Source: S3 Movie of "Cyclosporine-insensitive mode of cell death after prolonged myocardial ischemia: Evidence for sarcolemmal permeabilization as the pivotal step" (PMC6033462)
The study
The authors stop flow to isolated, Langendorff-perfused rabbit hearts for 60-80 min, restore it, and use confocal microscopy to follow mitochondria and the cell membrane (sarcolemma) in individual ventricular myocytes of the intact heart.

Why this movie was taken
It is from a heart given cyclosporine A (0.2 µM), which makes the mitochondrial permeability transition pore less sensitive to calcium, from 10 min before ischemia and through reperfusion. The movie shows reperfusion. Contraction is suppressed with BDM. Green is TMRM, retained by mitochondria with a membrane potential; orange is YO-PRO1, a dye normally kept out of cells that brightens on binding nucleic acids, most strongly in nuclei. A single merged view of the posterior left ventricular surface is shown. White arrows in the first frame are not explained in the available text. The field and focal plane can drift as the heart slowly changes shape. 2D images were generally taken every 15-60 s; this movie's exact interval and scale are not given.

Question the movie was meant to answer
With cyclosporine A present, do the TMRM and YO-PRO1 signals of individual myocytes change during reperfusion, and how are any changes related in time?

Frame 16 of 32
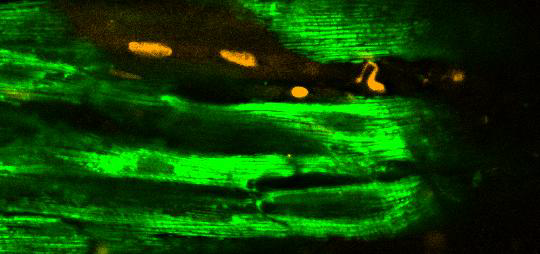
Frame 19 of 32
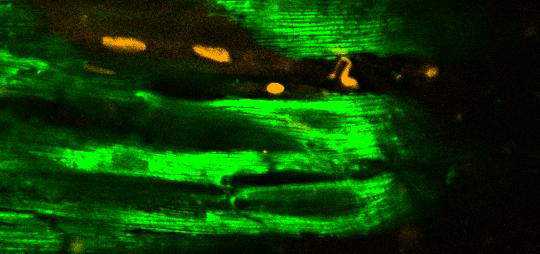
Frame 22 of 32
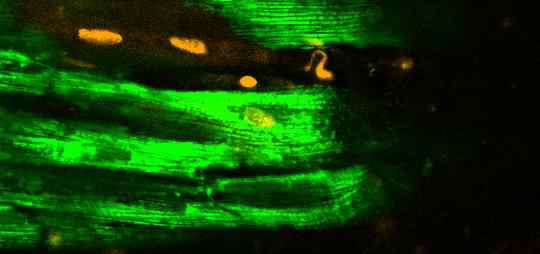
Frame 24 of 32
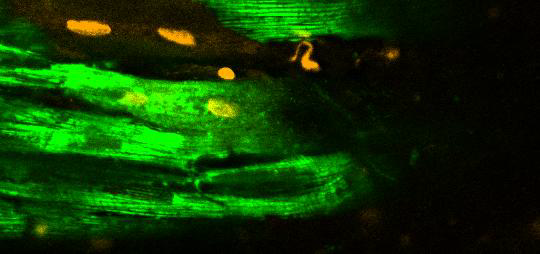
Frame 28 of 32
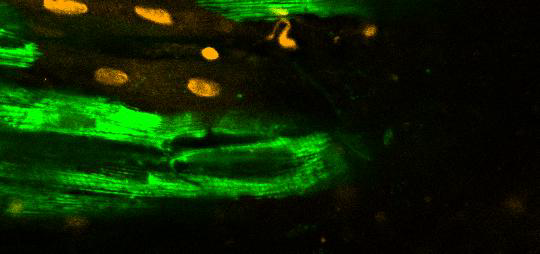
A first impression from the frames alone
Shortening runs in two phases, a slow creep with dye entry and then an abrupt contracture before depolarisation. Seen: relative to the curved nucleus, the TMRM-rich end is almost fixed through frame 19, draws back modestly over frames 20-22, then jumps well behind it in frame 23. The curved nucleus keeps its distance from the dead cell's nuclei, so the whole tissue is not moving this way. TMRM is still strong in frame 23. Inference: calcium leaking in slowly starts force generation despite BDM, and polarised mitochondria supply ATP for a final hypercontracture that may widen the leak. The order could make contracture the link between a small leak and full collapse.

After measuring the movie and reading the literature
Leaking heart cell pulls back before mitochondria fail
In the one cyclosporine-treated rabbit heart cell that can be followed here, a normally excluded dye starts to enter, the cell's end then pulls back over about 90 seconds, and most of its mitochondrial signal is lost only afterwards; in a control cell the pull came after local mitochondrial loss began, so the order is not shown to be general and its cause is untested.

The claim that contraction links a small leak to mitochondrial collapse is untested: the movies carry no calcium or ATP signal, and only one cyclosporine cell is visible. The order of events in that cell can be checked, and in the other movies it does not repeat (0 of 4).

In this cell the movement is real. Against a dead neighbour's nucleus, whose spacing to its twin stays at 89-90 px, the TMRM-rich end holds within about 2 px until frame 20 and then moves inward about 5, 30 and 45 px in frames 21-23, the same in three row bands. The cell's own nucleus moves too: its right edge steps 10, 1 and 27 px inward, then recoils 7 px. After TMRM has gone, the dye-filled cell ends near 105-110 px, where the TMRM-rich end had stopped in frame 23. The end was therefore displaced; this was not only a front of depolarisation. A neighbouring nucleus is dragged 12 px and partly recoils.

The first reader's wording needs narrowing. The end is already 30 px in by frame 22, and three 30 s steps cannot define a creep and a jump. Dye is visible in the nucleus one or two frames before large movement. Cell-mean TMRM is still about 94% at frame 23, but the tip is already dim, so order there is open. Focus of the lower cell dips at the same step, and the left end is not reliably in plane; the authors' outlines shrink only from about 109 to 100 µm. Whole-cell shortening is not shown.

Two measurements weigh against the proposed mechanism. In the control S5 cell, a neighbour is pulled mainly at frames 19-21, after TMRM in that end had fallen from about 131 to 45. In the H2O2 movie two nuclei approach by 35% as TMRM falls, with no dye haze. Marked shortening under BDM thus needs no dye entry, and low-ATP, rigor-type shortening is a serious rival. S2 is uninformative before dye entry.

The paper says most such cells 'showed some contraction', inconsistently, and doubts hypercontracture as the cause of permeabilisation. Fig 2 shows this cell with recentred crops and plots intensity only; Fig 6 shows dye before TMRM loss in all 8 plotted cyclosporine cells without movement. Calcium-plus-ATP and rigor contracture are established. What remains new is the movement time course of one cell. The next test is to measure end position in the authors' nine cyclosporine and thirteen control cells, with z-stacks.

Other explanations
(1) Rigor-type or low-ATP shortening, weakly blocked by BDM. FOR: S4 shortens under H2O2 as TMRM falls, without dye haze; S5 is pulled after TMRM loss starts. AGAINST in this cell: bulk TMRM still high during retraction; small recoil afterwards. About 0.4 among contraction mechanisms; inseparable from calcium contracture without calcium and ATP signals.
(2) Tilt, bulge or focus change. FOR: N2 appears only around frames 22-23, N1 changes from sliver to oval, lower-cell sharpness falls 1.88 to 1.03. AGAINST: landmark spacing is constant, the neighbour nucleus is dragged and recoils. Sole cause about 0.12; contribution likely.
(3) TMRM loss from the tip misread as retraction. FOR: the paper describes waves from a cell end (S7 Fig); tip dim in frame 23. AGAINST: N1's right edge moves 27 px at the same step, and the later dye haze does not extend to the old end. Sole cause about 0.04.
(4) Loss of end attachment with passive recoil. FOR: authors speculate on disrupted cell contacts; abrupt. AGAINST: neighbours are pulled along. About 0.1; may coexist.
(5) Drift or missed frame: rejected.

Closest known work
PMC6033462 (source, opened) is nearest: same cell, same dye-before-TMRM order, and contraction mentioned for most cells. Left as new: only the time course and direction of movement in this one cell.
PMC12325465 (passages opened): calcium plus ATP contracture that ruptures the sarcolemma, and rigor-type contracture; no order of leak, contraction and depolarisation per cell was found in the passages read.
PMC4255825 (passages opened): cites isolated-cell work in which hypercontracture depended on re-energised mitochondria and was not prevented by cyclosporine; also shows rigor contracture after photodamage. Differs: isolated cells, no leak-dye timing.
PMC4648198 (passages opened): calcium oscillations, then overload and hypercontracture in isolated cells.
Source reference 24 (calcium waves in anoxic-reoxygenated mouse heart) was not found by the search and not opened.

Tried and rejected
My first statement that the S4 H2O2 movie showed no retraction was by eye and wrong: tracked nuclei approach from 170.8 to 110.9 px. Missed or repeated frame and whole-field drift (rejected). Pure depolarisation front (rejected as sole cause). Sliver bias as the whole cause of N1's shift (rejected: right edge moves at three thresholds); its early centroid shift is not relied on. First YO-PRO profile gave NaN from frame 21; redone. N2 before frame 23 is only a weak peak, so internuclear compression is not used. Sarcomere and whole-cell length not measured.

